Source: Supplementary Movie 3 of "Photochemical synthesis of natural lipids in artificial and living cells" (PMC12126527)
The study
The authors work on a light-driven reaction in water, intended to join a fatty-chain ester (NHPI ester 2b) to a single-chain lysolipid acrylate (1b) to make the two-chain phospholipid POPC. The dye eosin Y is the photocatalyst and BNAH the reducing agent. They test the reaction in cell-free mixtures and in cultured cells.

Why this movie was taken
It follows POPC vesicles already formed in situ from the reaction mixture, in PBS between a glass slide and coverslip, while they are kept under green light. There are no living cells. Other movies are the controls without light or without eosin Y. Single panel, phase contrast, greyscale, with no fluorescent marker shown; in this setup the microscope's own excitation light (530–580 nm) drives the reaction. The movie covers 15 min; the frame interval is not stated and no clock is printed. The white bar is a scale bar whose length is not given.

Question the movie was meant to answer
What happens, if anything, to the size, shape and number of existing vesicles during continued green illumination?

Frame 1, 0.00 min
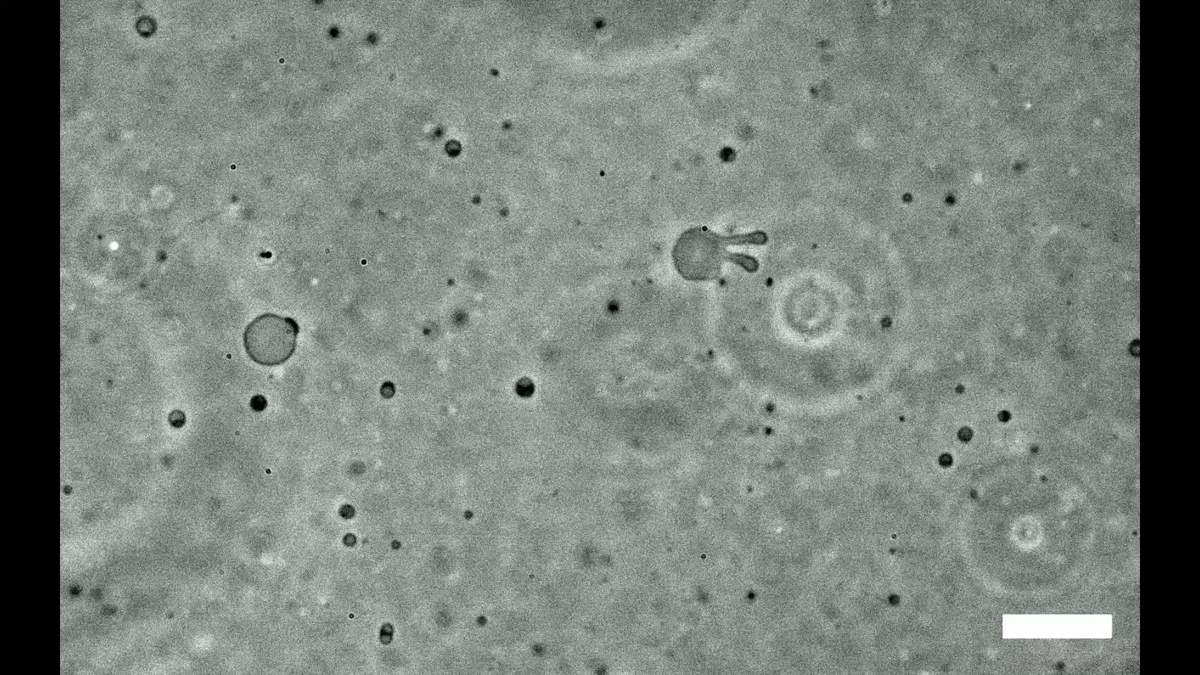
The system is a set of membranes that may be able to grow from their own reaction mixture. POPC carries two fatty chains and packs into closed bilayers around water; its precursor 1b has one chain and, like other lysolipids, should favour micelles. Under green light, eosin Y with BNAH as electron donor is expected to reduce ester 2b, which should lose its NHPI group and CO₂ to give an alkyl radical that adds to the acrylate of 1b. New POPC inserted into a vesicle would add membrane area, and if enclosed volume does not keep pace, the surplus must go into tubes, buds or folds. The experiment asks whether existing vesicles change this way under light.

The starting population is mixed. Two large vesicles have thin rims and pale interiors, as expected for few bilayers around water. One is round with a dense body at its edge; the other already bears two blunt, finger-like protrusions, so it holds more membrane than a sphere needs, though one frame cannot show whether light caused that. Many smaller bodies are dense throughout or on one side: probably multilamellar vesicles or droplets of unreacted ester, possible feedstock. Broad rings come from objects out of focus. Growth cannot yet be judged.

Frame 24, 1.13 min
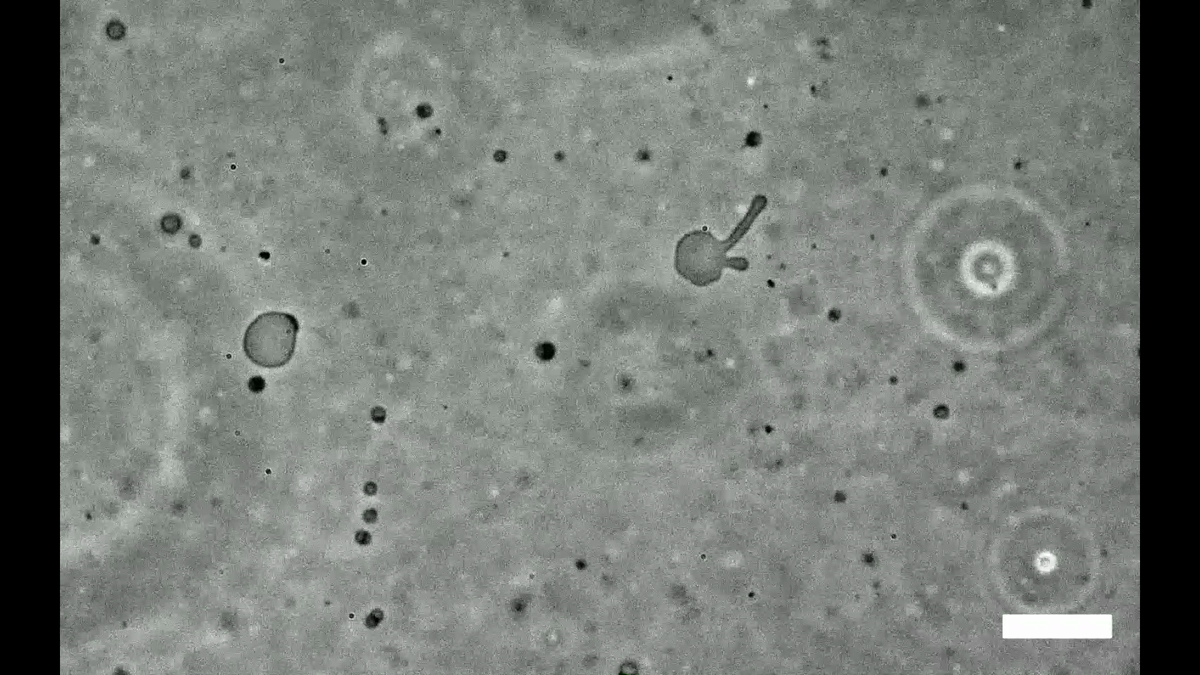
The vesicle with two protrusions is redistributing its membrane. One finger lengthens by roughly a third and swings away from its partner, while the other retracts to a short stub; the change is progressive, and the body stays about the same size. Both fingers are continuous with the body, so lipid and enclosed water can probably pass from one to the other through it. Their combined length rises only slightly, so exchange explains most of this, and net growth from new POPC is possible but not shown here.

The round vesicle has begun to widen: its diameter rises by about 4% in 1.1 minutes, roughly 8% in projected area. It also becomes slightly elongated with a flattened side, so its membrane is slack while its outline grows. New POPC entering the bilayer would do this, though flattening onto the glass could contribute; water loss alone would not widen it. The dense body at its edge bulges outward as a lens near 0.5 min and then lies flush as a cap, but keeps about the same area and thickness, so a loss of lipid into the membrane is not shown. The small dense bodies mostly drift, so their changing positions say nothing about vesicle number.

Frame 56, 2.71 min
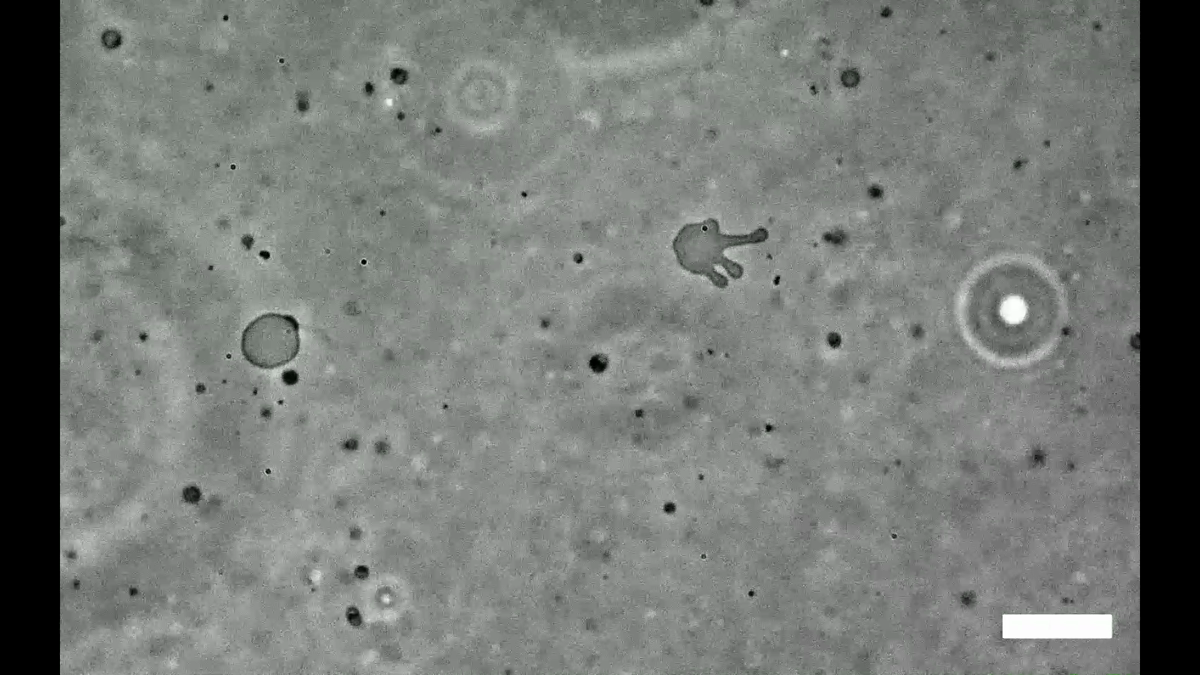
The fingered vesicle is turning more of its body into protrusions. It had one long finger and a stub, but by about 1.8 min a second short finger has pushed out beside the stub, and now there is also a small bud on the opposite side. The long finger has shortened by about a quarter, yet the summed length has risen while the body's outline has become about 7% smaller and angular. The whole outline encloses nearly the same projected area as before, so membrane is moving from body to fingers; whether the total has also grown depends on the body's hidden thickness. Newly made POPC could favour this shift, as could water loss, and lipid entering the outer leaflet first would favour outward bending. The knobbed tips on narrower stalks fit a membrane that prefers high curvature, but growth in this vesicle's total area remains unproven.

The round vesicle goes on widening, by another 4% in diameter, while it switches between squarish and nearly round outlines. Its membrane is therefore slack and its outline is growing at the same time, which fits added lipid better than general water loss. Its dense cap persists at the same edge. No vesicle visibly divides.

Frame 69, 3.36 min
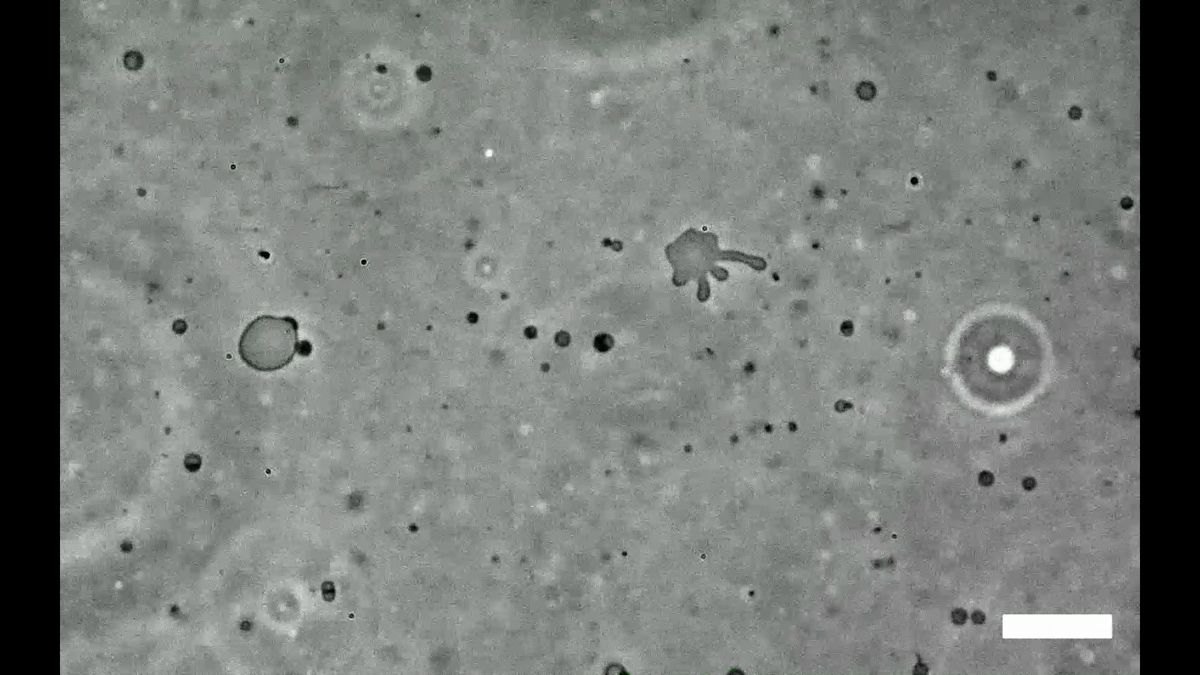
The fingered vesicle now spreads its excess membrane over more sites instead of feeding one dominant tube. The bud opposite the fingers proves transient: the body becomes lobed, smooths within seconds, then becomes scalloped again. The long finger bends but keeps roughly its length, while one of the two shorter fingers extends and its neighbour shrinks to a knob. A new small bud stands beside them by the end. The body does not clearly shrink further, so the earlier conversion of body into protrusions has slowed. These reversals fit a slack bilayer shifting lipid and water between connected compartments; the persistent surplus of area is compatible with POPC insertion, but also with water loss.

The round vesicle keeps its cap and widens a little further, to about 10% above its starting diameter. A dense body travels round its rim to lie next to the cap without visibly fusing, so no lipid delivery is shown and this widening does not come from a visible fusion. The large ringed object changes width only with focus, which is not growth, and neither large vesicle divides.

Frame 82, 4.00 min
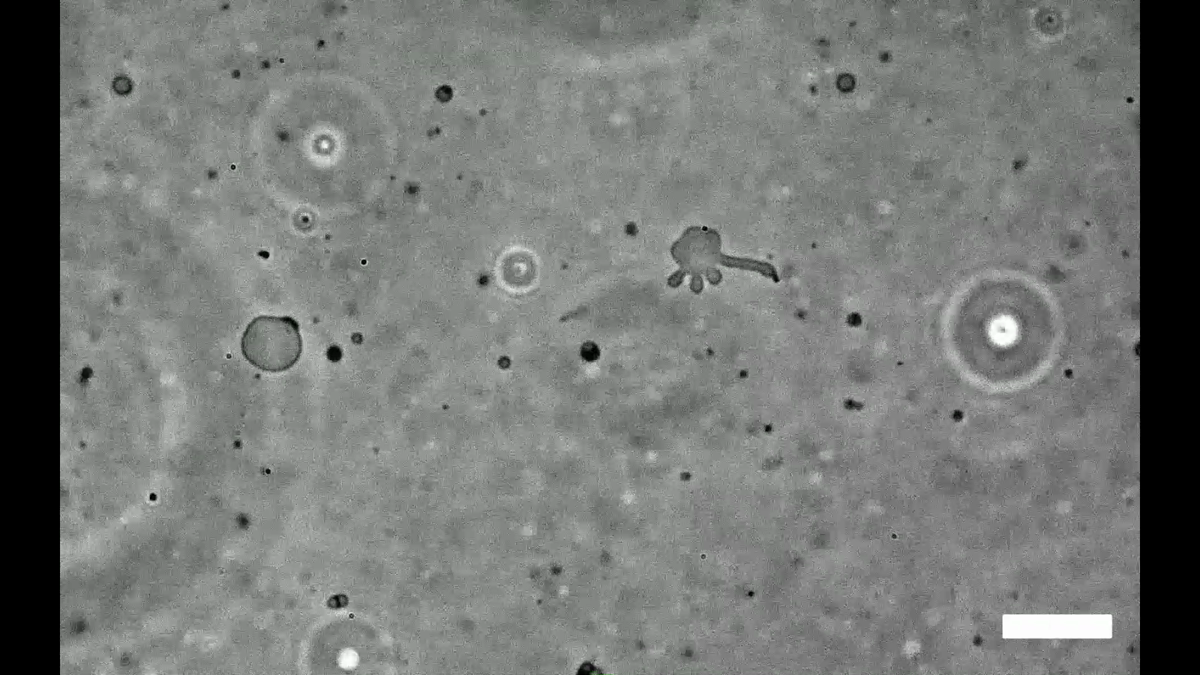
The fingered vesicle is again moving body membrane into protrusions, so the pause noted earlier was temporary. The bud on its lower flank grows into a true finger while the longest of the short fingers draws back, leaving three similar knobs on narrow necks. The long finger wavers, then ends slightly longer, while the body becomes a little smaller and rounder. More, narrower protrusions with less body are what a membrane with more area for its enclosed volume would form, as after POPC insertion, though water loss could do the same. The similar knob sizes suggest that the membrane favours a particular curvature, perhaps because its outer leaflet has gained lipid. The knobs stay attached, so this is budding without division. The long finger's dark tip probably reflects overlap with a nearby particle that was already there.

The round vesicle keeps its cap, becomes slightly rounder and is now about 12% wider than at the start, so its slow enlargement continues. The dense body beside it drifts away intact, so their contact was brief and caused no visible fusion.

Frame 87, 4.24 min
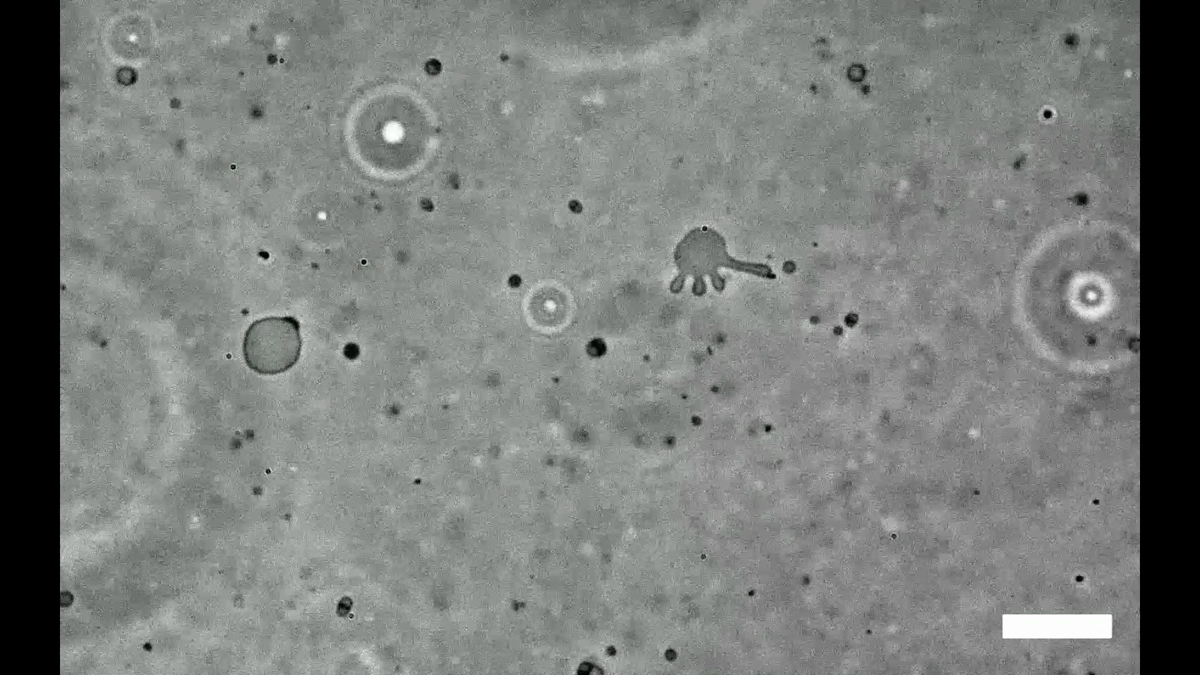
The fingered vesicle keeps its number of protrusions and settles into a more even shape: its body loses its lobes and becomes rounder, while the three knobs stretch into slightly longer, club-shaped fingers. The long finger bends, straightens and ends slightly shorter, with a wider base that tapers into the body. Lipid and water are probably still passing between these connected compartments. The body does not clearly shrink here, so this short interval shows rearrangement more than new area. The necks persist without pinching off, consistent with a membrane that favours outward curvature, though the cause, POPC insertion or water loss, remains open.

When the long finger swings aside, the dark speck separates from its tip, which supports the earlier reading of overlap. A dense particle then appears just beyond the finger, but no pinching is seen, so it more likely drifted in than budded off. The round vesicle keeps its size and cap, becoming slightly squarish again.

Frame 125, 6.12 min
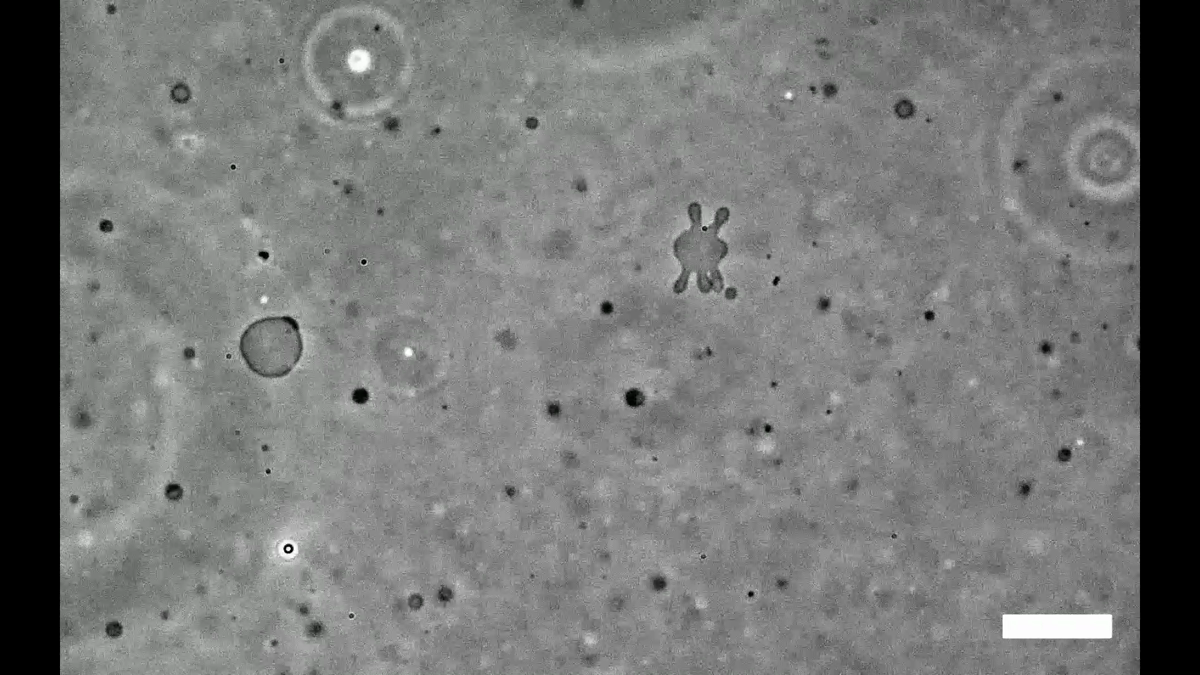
The fingered vesicle gives up its dominant tube and shares its surplus membrane among several short, similar fingers. The long finger is reduced to about the length of its neighbours within some 20 seconds, with no detached tube visible, so it probably retracted into the body. Five to six club-shaped fingers then surround the body. One briefly extends to roughly twice the others' length around 5.5 min and shortens again, and by the end two fingers project opposite three, with blunt lobes on the flanks between them. The summed finger length is little changed and the body does not clearly shrink, so this is mostly redistribution; finger number alone does not measure new POPC. The recurring knob size again suggests a preferred outward curvature. The small body beside the fingers cannot be identified as a daughter, since no pinching is seen.

The round vesicle keeps its cap and widens steadily, by about 4% over these 1.9 minutes, to 17% above its starting diameter and more than a third above its starting projected area. A steady rise through all its outline fluctuations is growth of the outline and not a fluctuation. It weakens general water loss as the explanation and fits lipid insertion, without proving it.

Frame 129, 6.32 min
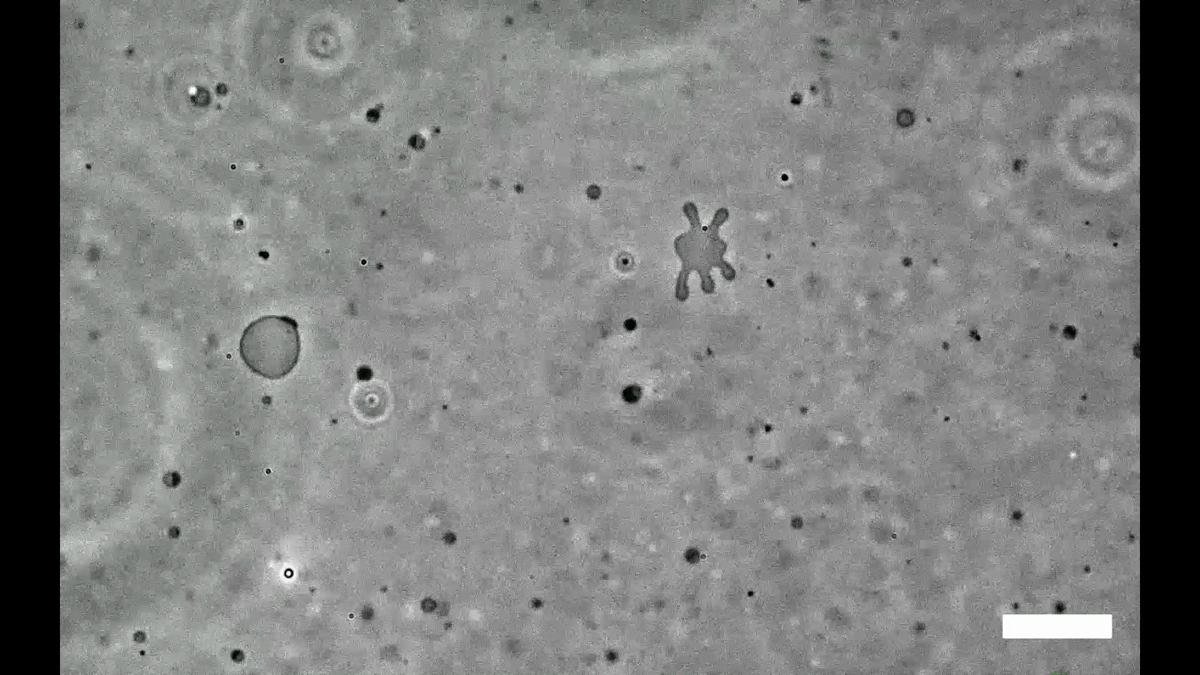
The fingered vesicle keeps five protrusions and spreads them outward around a smaller-looking, more angular body. The lower finger nearest the small separate body first lies crowded against its neighbour, then swings out within a few seconds and stays there as a distinct club. The opposite lower finger ends slightly longer, and the blunt lobes on the flanks remain. Much of this is fingers pivoting on flexible necks, with little sign of new area over 12 seconds.

The small body moves up to the swinging finger's tip and is then no longer distinguishable. It may have fused with the finger, been a knob on an unseen neck, or drifted out of focus. Fusion would be another way to add membrane, but no joining is resolved, so a gain cannot be credited to it or to new POPC.

The round vesicle flexes between squarish and slightly elongated outlines and keeps its cap, so its membrane remains slack. Twelve seconds is too short for its slow widening to show, so the lack of a visible size change here does not mean that growth has stopped.

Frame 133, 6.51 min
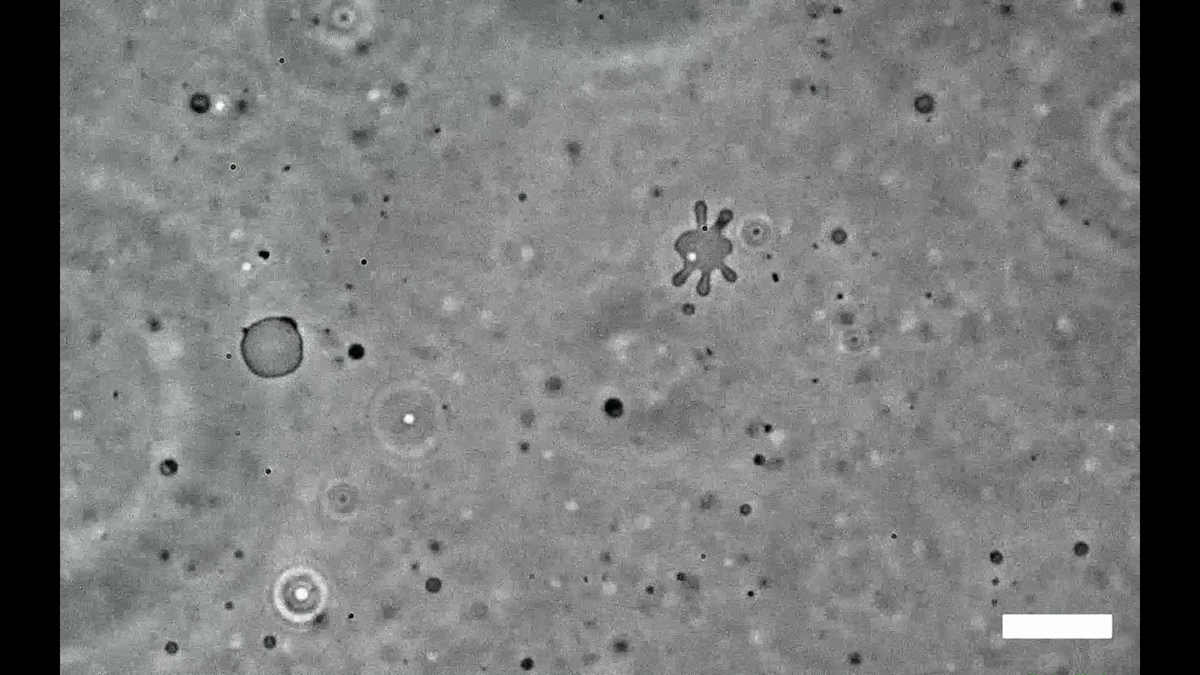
The fingered vesicle keeps its five protrusions and again trades length among them. The lower finger farthest from the round vesicle's dense neighbours stays splayed, while the one on the near side holds its length until about 6.41 min, then shortens by roughly a third. Meanwhile one of the two opposite fingers stretches clearly by 6.46 min and partly draws back within three seconds. The body does not visibly shrink and its flank lobes persist, so lipid and water are probably being exchanged through the necks, with no measurable gain in area over these 11 seconds. The similar finger sizes again fit a membrane favouring outward curvature.

A dense body ends just beyond the lower fingers, but a particle was already approaching from the side, and no neck pinches, so it is probably not a daughter vesicle.

The round vesicle remains slack and squarish, with its size and cap unchanged. A small dense spot now touches its rim opposite the cap; this may be a brief contact, and no fusion is visible.

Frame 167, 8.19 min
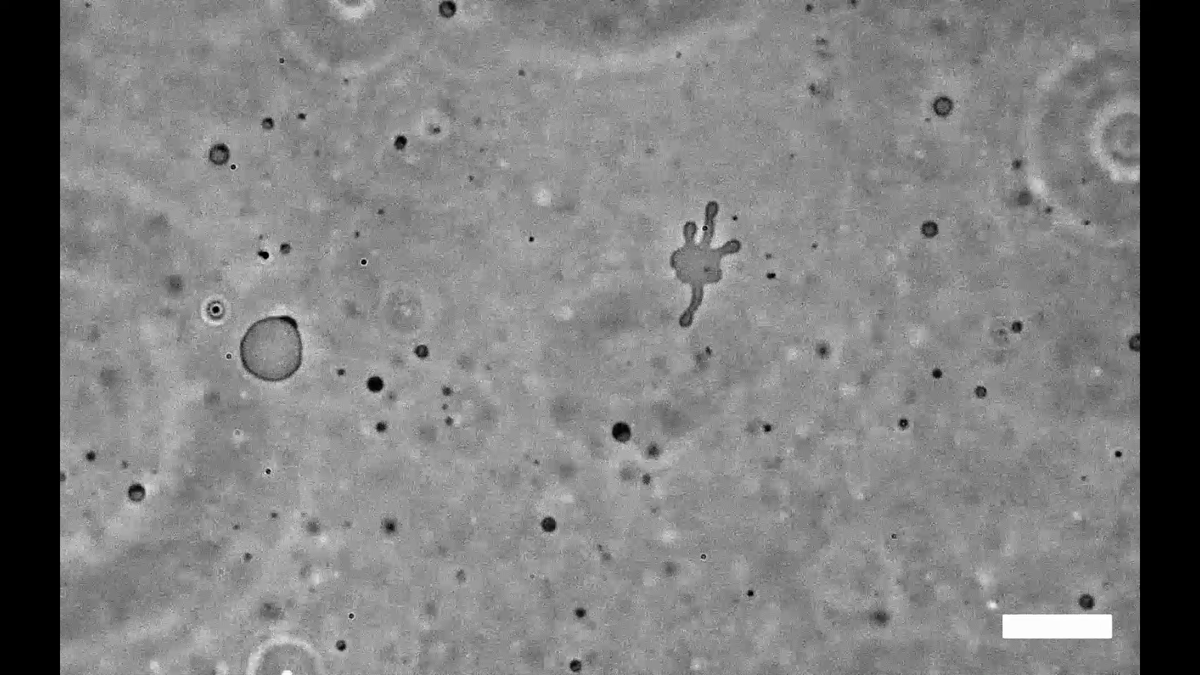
The fingered vesicle swings from many short fingers back to a few long ones, so its evenly shared state was not an endpoint. By about 7.35 min a flank facing the drifting particles has grown a knob, giving roughly six protrusions, while one of the upper pair has become the dominant finger. Between about 7.75 and 8.1 min the three lower fingers are lost one after another until a single long, curved one remains, leaving three fingers opposite it, one of them also long. No detached daughter is seen, so the lost fingers probably merged or drained back through the connected body. Under these reversals runs a slow one-way trend: the body's outline is about a tenth smaller than near 6.5 min and almost a third smaller than at the start, while the fingers hold correspondingly more. The whole outline keeps nearly the same projected area, so body membrane is being moved into narrow protrusions, without a measurable gain from new POPC.

The round vesicle loses the spot on its rim, confirming a brief contact. It becomes rounder, then slightly elongated, keeps its cap and widens by a further 3%, to about 22% above its starting diameter, which again argues against strong water loss throughout the sample. Neither vesicle divides.

